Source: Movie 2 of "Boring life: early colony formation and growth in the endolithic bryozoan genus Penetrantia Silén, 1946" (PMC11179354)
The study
The authors keep living boring bryozoans, which dissolve their way into mollusc shells, in seawater tanks and document settlement, reproduction and colony growth in a tropical species (Guam) and a temperate one (Roscoff, France).

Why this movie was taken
It documents growth of a mature, untreated colony of Penetrantia clionoides from Guam, inside a translucent shell fragment of the gastropod Drupa morum, kept in unfiltered seawater at 28-30 °C. The fragment was fixed in a Petri dish and photographed about daily through a stereomicroscope; there is no fluorescent marker. A colony consists of feeding zooids (autozooids), which open at the shell surface through borehole apertures, and thin tubular stolons running within the shell, with tiny tubulets reaching the surface. It is a single view, opening with a title card. A printed counter runs from Day 1 to Day 26. Circles and arrows with lengths in µm are added by the authors; what the circles mark is not stated. No scale bar is described.

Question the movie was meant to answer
How does the colony change over the observation period, where do new parts appear, and how fast?

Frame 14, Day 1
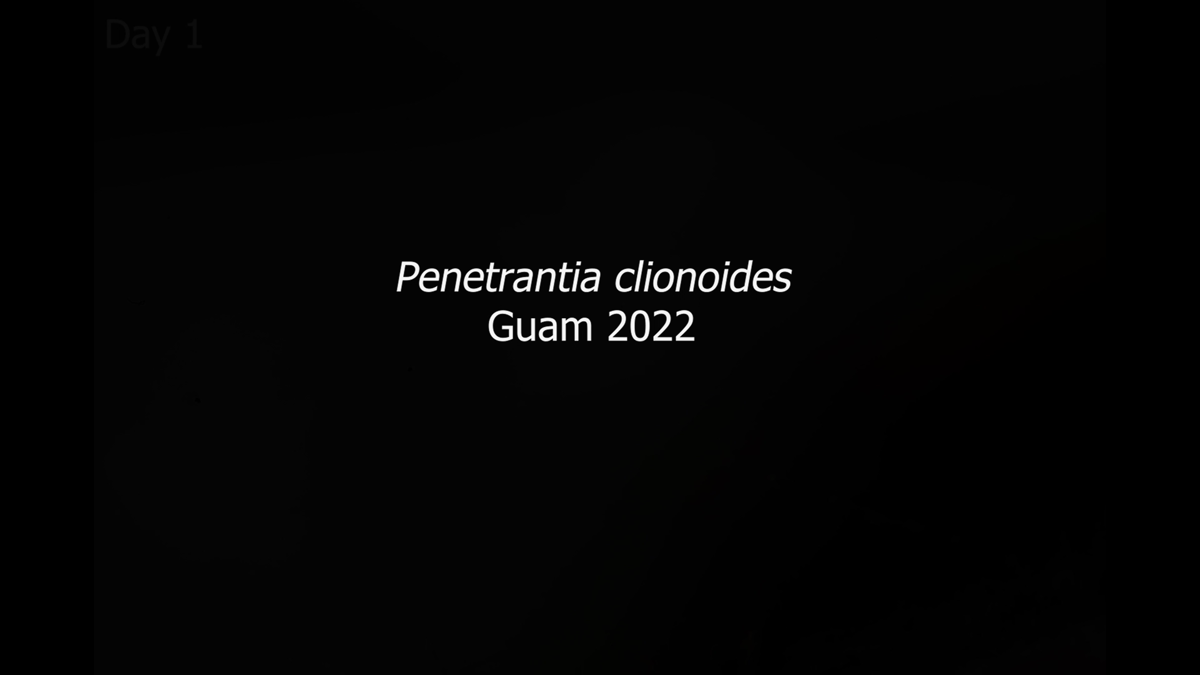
Penetrantia clionoides is a colonial bryozoan that lives wholly inside mollusc shell, probably dissolving the carbonate chemically as it grows. Its feeding units, the autozooids, each sit in a borehole opening at the shell surface. In this genus, an autozooid pushes a ciliated tentacle crown out of the aperture to filter plankton and retracts it behind an operculum. Thin stolons run through the shell and join the zooids into one animal, so food captured by established zooids can presumably be shared with growing parts that cannot yet feed. Tubulets link the stolons to the surface; their function is less certain, though exchange with seawater or a role in boring is plausible.

Growth therefore couples two processes: living tissue extends and buds, and shell is removed ahead of it. Following one mature, untreated colony through translucent shell for 26 days will test whether stolon tips lengthen, branch or bud new autozooids, where they do so, and how fast, in warm water with natural food.

The colony's state cannot be read yet: the species title still covers a nearly black view, with the Day 1 counter and shell only faintly emerging. No zooid, stolon or aperture can be identified, so the baseline must come from the next clear image.

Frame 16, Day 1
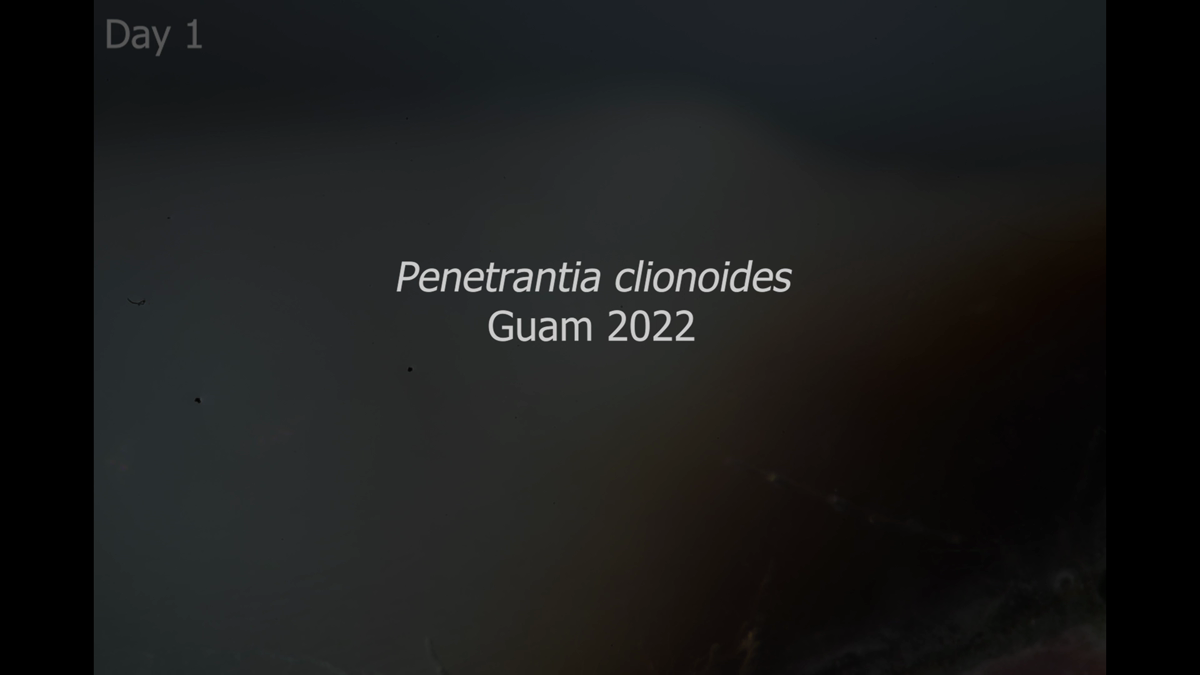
The colony has not grown here: the counter still reads Day 1 and structures appear only because the title is fading. What emerges is the first hint of its starting layout. A thin pale thread with several brighter nodes runs through the darker part of the shell, probably a stolon. The nodes may be tubulets rising from it toward the surface or sites of zooid budding, but this dim view cannot separate these.

The thread points toward a faint ring with a dark centre in the encrusted margin, and a second strand lies nearby. The ring is only about 50 µm across, whereas borehole apertures in this genus are reported as 80-100 µm wide (PMC11024686), so it is probably the opening of some other shell dweller. The colony's established, feeding zooids are therefore not located yet. At its other end the stolon reaches toward paler shell where no comparable network is visible. That apparently open shell is space the stolons could colonise, although faint or deep ones may still be hidden.

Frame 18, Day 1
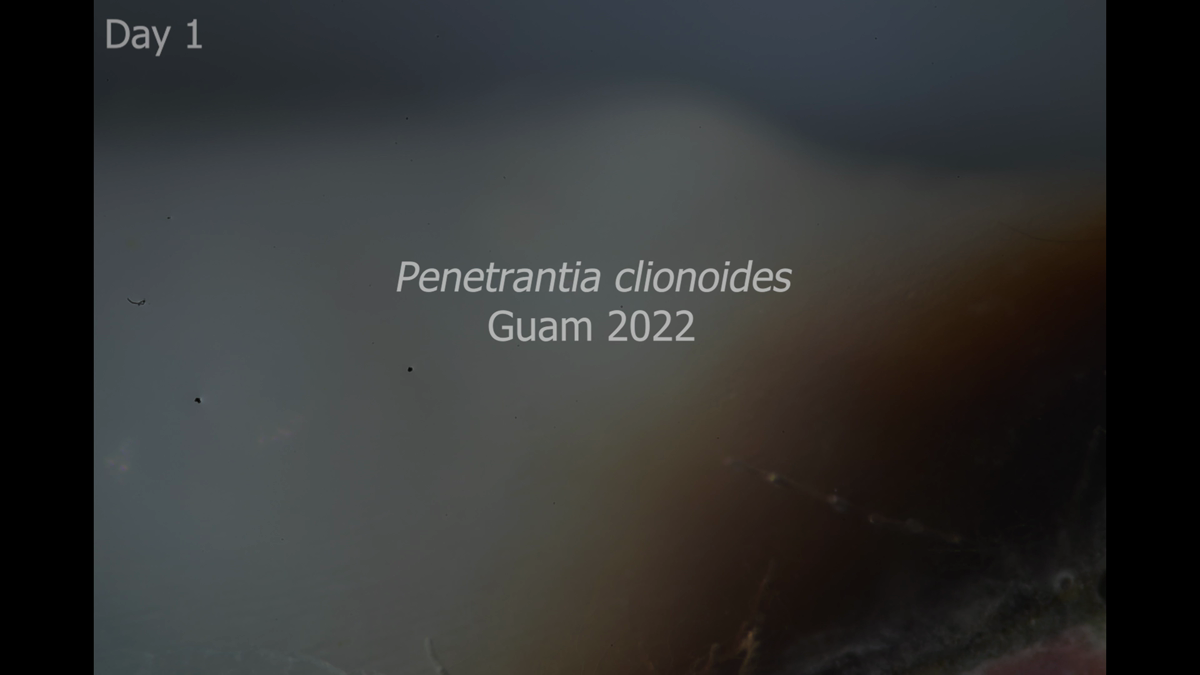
The colony is still at its Day 1 state. The counter has not advanced and every structure holds its place as the image brightens, so this is a clearer baseline rather than growth.

The probable stolon now shows about half a dozen nodes at fairly short intervals, the farthest a faint one at the edge of the paler shell. Such repetition suggests that the stolon produces side structures in series as it lengthens. Tubulets would fit, although the broader node partway along could be an early zooid bud. That outer end may be the growing tip, but only later elongation can show this.

A short, apparently branched strand lies nearer the fragment's margin. Fine threads also run along the edge of the paler shell, so my earlier note was too quick to treat that region as uncolonised. They may belong to the same colony, but no connection is visible.

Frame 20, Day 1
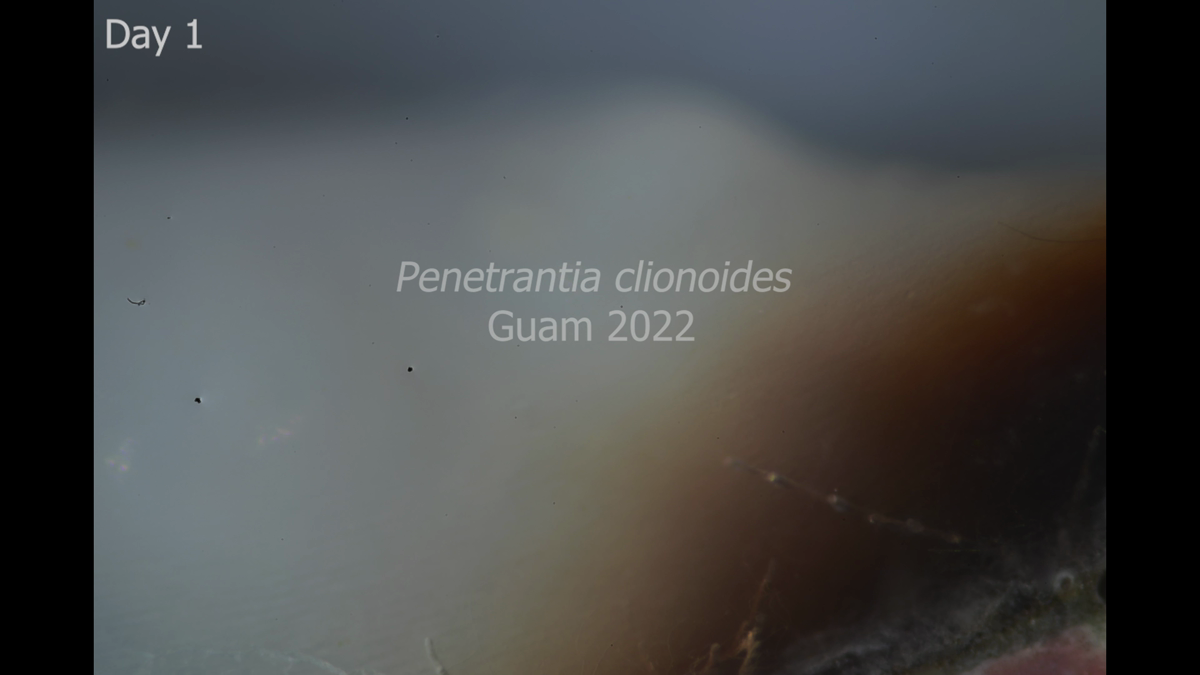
The colony is still at its Day 1 state: the counter has not moved, and the nodes along the probable stolon keep the same number and spacing, so nothing has grown or budded.

The clearer image shows the stolon as one continuous tube joining its nodes, which supports side structures borne along a shared axis rather than a row of separate borings. Its outer end still thins to a faint node at the edge of the paler shell. If that is a growing tip, tissue there would have to dissolve carbonate ahead of itself, supplied from older parts behind.

At the other end, the stolon fades into the encrusted shell margin before reaching the ringed opening. No link between them is visible, so the older zooids that must feed this stolon probably lie out of view or under opaque shell.

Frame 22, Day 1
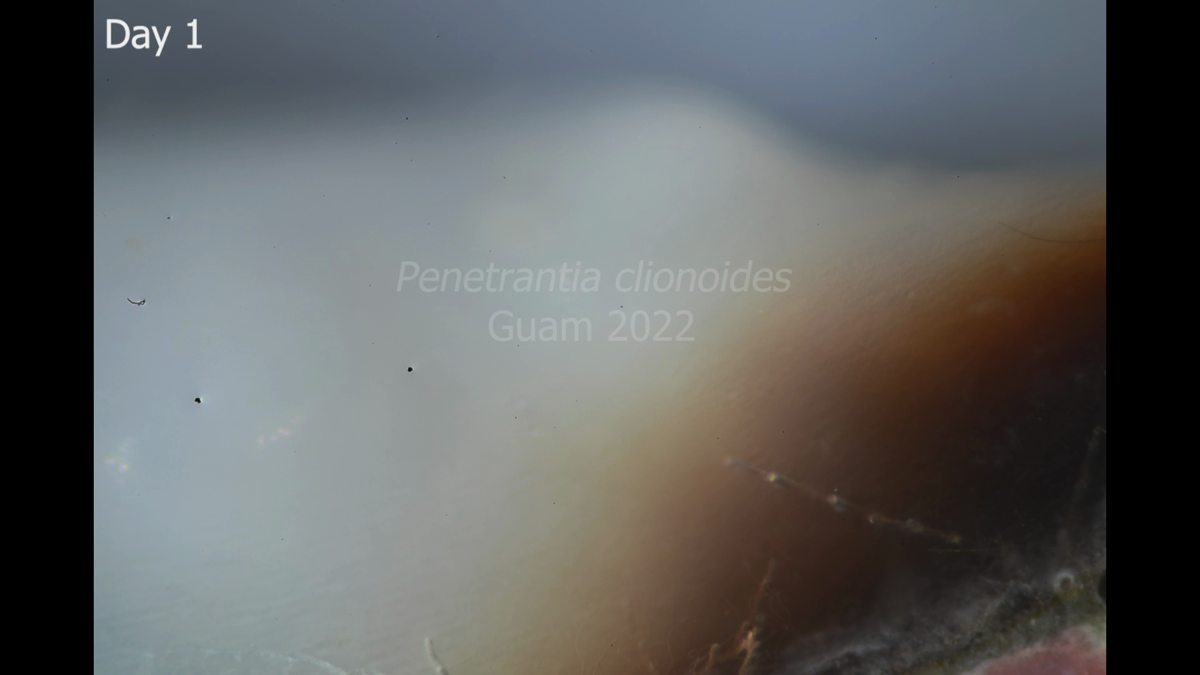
The colony is unchanged and still at Day 1: every node on the probable stolon stays put and its outer end has not advanced, so the clearing title adds detail to the baseline but no growth.

The nodes now look unlike one another. Some are compact bright points, whereas at least two are wider, translucent swellings. If these differences are real and not an effect of depth or focus, the stolon may carry more than one kind of side structure, perhaps narrow tubulets alongside young zooid buds. An expanding swelling that gains an aperture would support the bud reading; one that stays the same size would weaken it.

I was also too ready to assign the fine threads elsewhere to this colony. Shell commonly hosts other borers, such as endolithic algae and fungi, and these threads show no visible link to the stolon, so their identity remains open.

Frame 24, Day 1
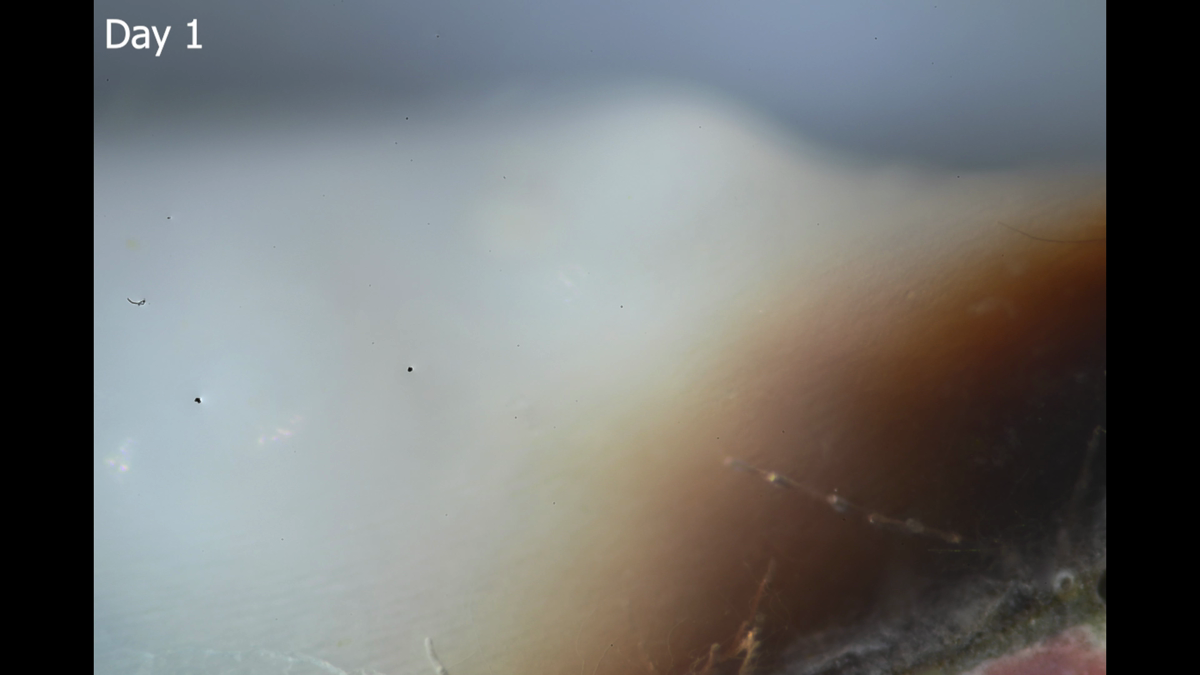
The colony does not grow over this interval. The counter still reads Day 1 and both ends of the probable stolon, with all its nodes, stay where they were, so this title-free view is the full baseline.

The stolon is visible from a faint point near the paler shell to a compact node short of the encrusted margin. Because both ends finish abruptly, I was too quick to treat only the one facing paler shell as the likely growing tip: either could extend, or the tube could simply pass out of sight into deeper or more opaque shell.

A much finer, broken line lies just beyond the node near the margin, without joining it. It is too faint to identify and could be an alga on or in the shell, or only a glint, so new threads alone would not be proof of bryozoan growth. Stronger evidence would be a tube continuous with this stolon that adds nodes as it lengthens.

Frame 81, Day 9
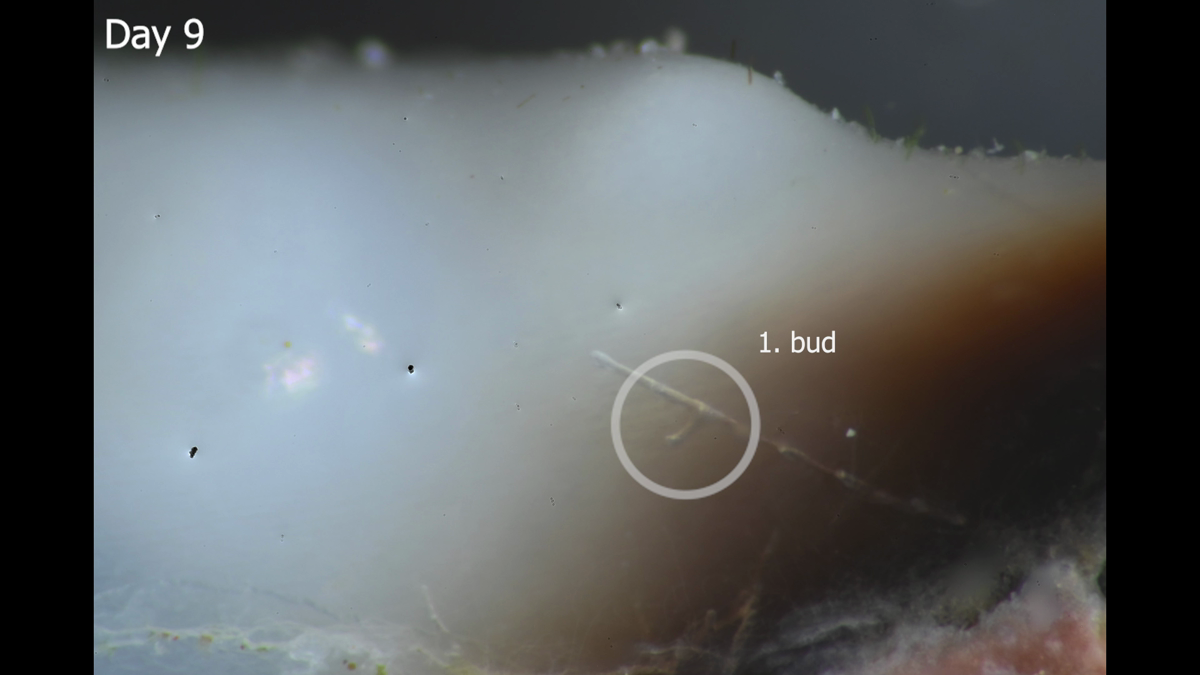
The stolon grows at its tip and has started a side bud. By Day 8 its end facing the paler shell has lengthened by 346 µm (the authors' measurement), an average near 50 µm per day, while the opposite end stays put and the old nodes keep their spacing. New tube is therefore added at the end, not by stretching older parts, presumably as tip tissue dissolves carbonate ahead of itself. This settles my doubt about which end was growing.

By Day 9 a short side branch leaves the new stretch, a little beyond the Day 1 tip; the authors label it "1. bud". The stolon seems to extend first and bud behind its tip, although the branch may have been hidden on Day 8, when focus was softer. No aperture is visible, so whether it becomes an autozooid remains open. From Day 8 to Day 9 the tip shows no clear advance. The older swellings have not visibly enlarged, which weakens my suggestion that they were young zooid buds.

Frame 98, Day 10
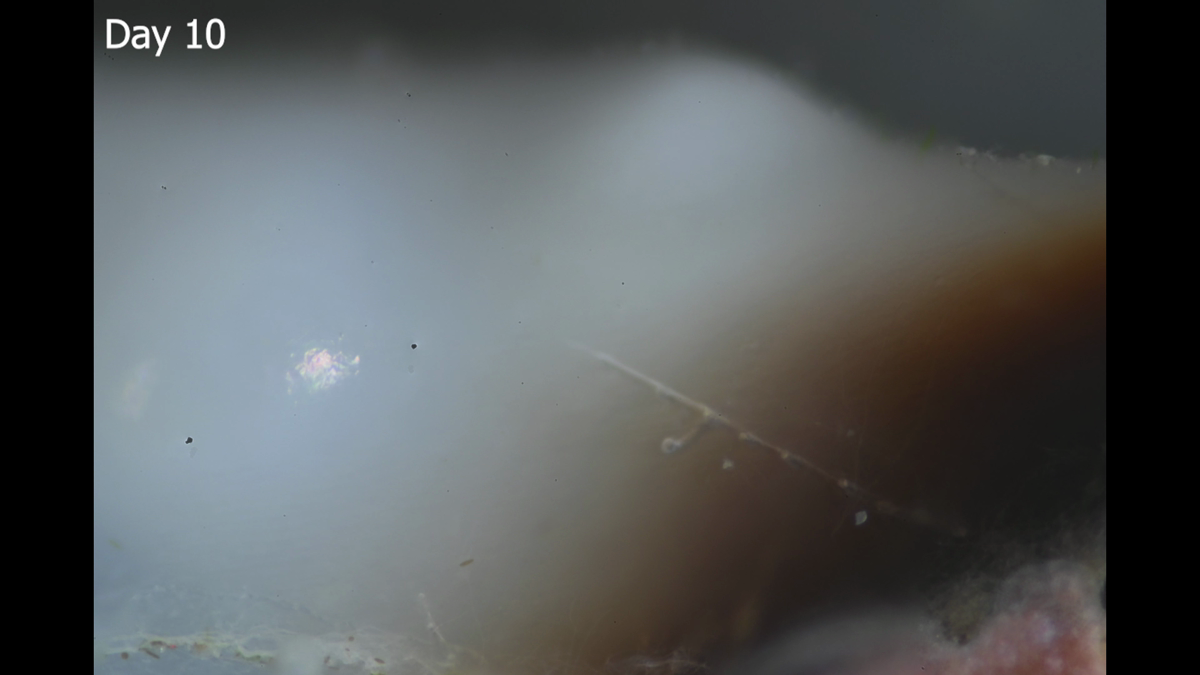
The first bud is taking shape while the stolon tip keeps extending. By Day 10 the side branch ends in a rounded, slightly hooked swelling, where on Day 9 it looked like a plain thin prong. Its stalk is barely longer, so most of the visible change is at its far end. This fits a zooid rudiment enlarging on a short stalk, with tissue there probably dissolving a wider chamber, and it strengthens the bud reading. Sharper focus may exaggerate the change, however, and no aperture or tentacle crown is recognisable, so it probably cannot feed yet and must rely on the colony.

The tip now reaches slightly farther into paler shell, by an amount roughly in line with the earlier average of about 50 µm per day, though its end is too faint for a firm rate. A small node on the stretch between bud and tip could be a tubulet. The older nodes hold their spacing, so extension remains confined to the tip.

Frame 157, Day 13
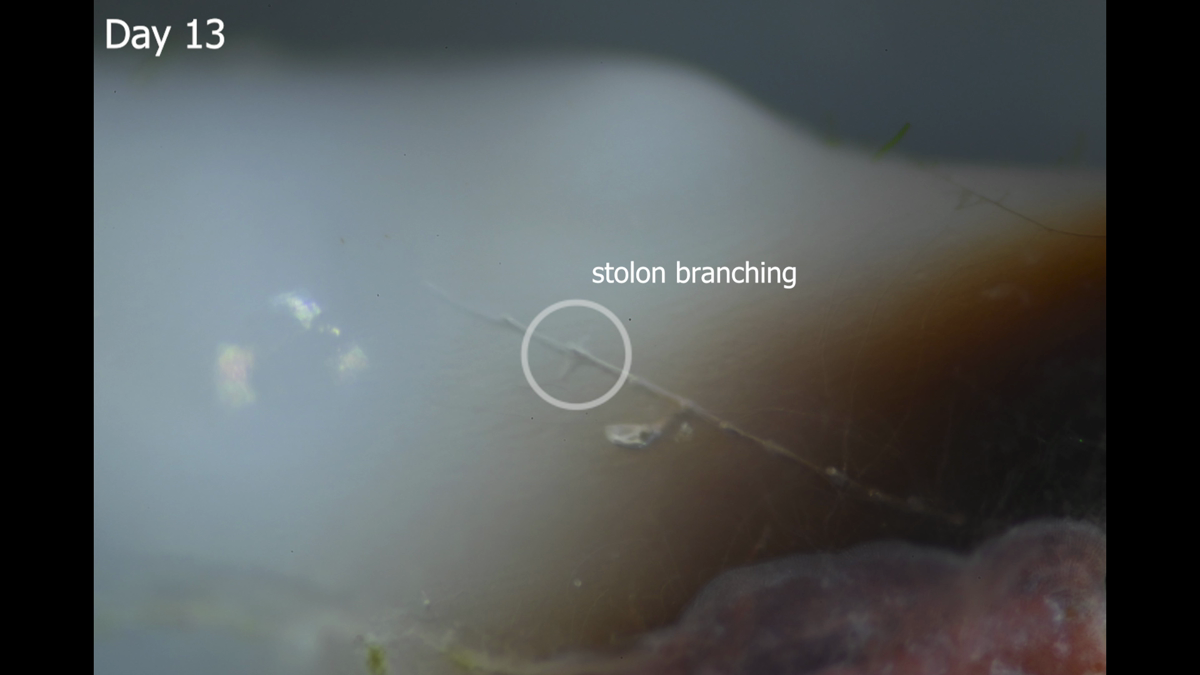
The colony now extends, branches and enlarges its bud at the same time. The stolon tip pushes farther into paler shell each day, so the tube beyond the first bud is nearly twice as long as on Day 10; since Day 9 it has gained very roughly 80 µm per day, though the end is faint.

By Day 13 short side prongs leave the stolon at a point the authors label "stolon branching", one clear and one fainter on the opposite side. They arise close to where the tip stood on Days 8 and 9, at a slight thickening already present on Day 12 but without prongs. Laterals therefore start at a prepared-looking site on young tube within about four days of the tip passing, which would let the colony spread sideways as well as forward.

The first bud has widened from a small hook into an elongated sac, mostly since Day 11, while its stalk stays short. This supports a developing zooid, probably hollowing out its chamber by dissolving carbonate, using resources from the colony. No aperture or tentacle crown is recognisable yet.

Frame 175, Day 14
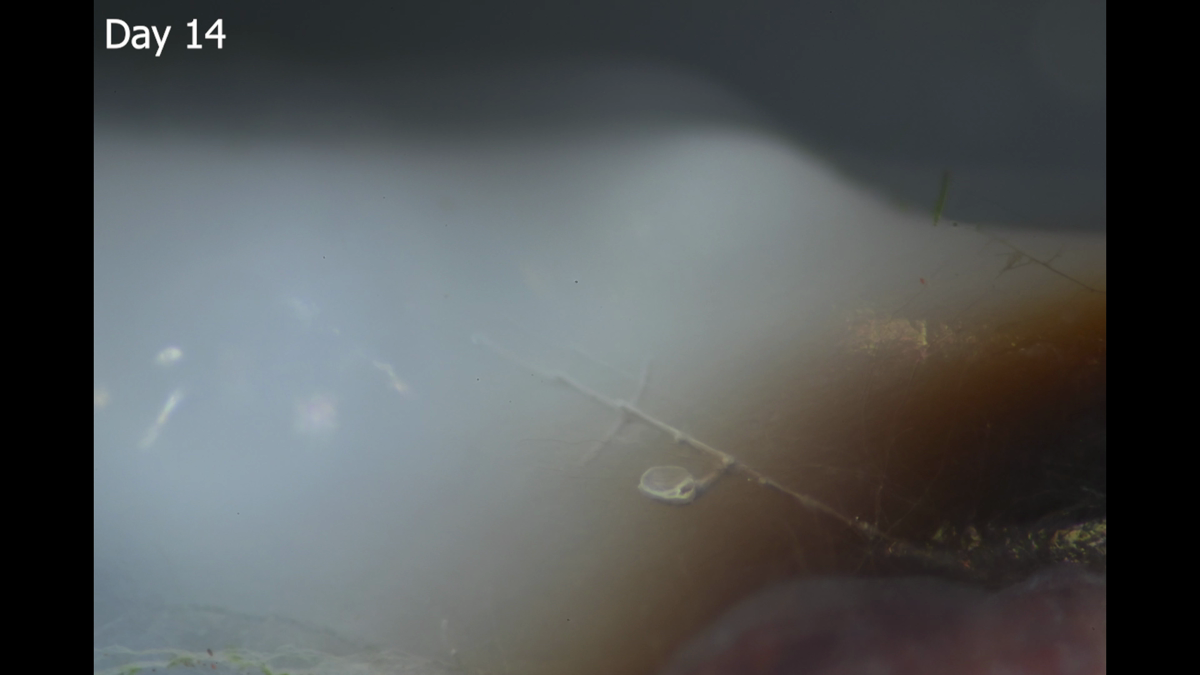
The colony is now growing mainly sideways. The two prongs at the branching point have become slender side branches, each roughly twice as long as on Day 13, leaving the stolon from nearly the same point on opposite sides. That paired, cross-like origin supports true stolon branching rather than tubulets alone, and each branch probably has its own tip dissolving shell ahead of it, so the colony can spread over an area instead of along one line.

The main tip shows little clear advance relative to the branch point and the node beyond it. The colony may be diverting resources to its laterals, but a one-day pause is within the uncertainty of such a faint end.

The first bud now looks like a broad oval chamber with a sharp rim, on a stalk still short. A developing zooid widening its cavity would explain this, though the fragment's changed tilt may exaggerate the width. No aperture or tentacle crown is recognisable, so feeding remains unproven.

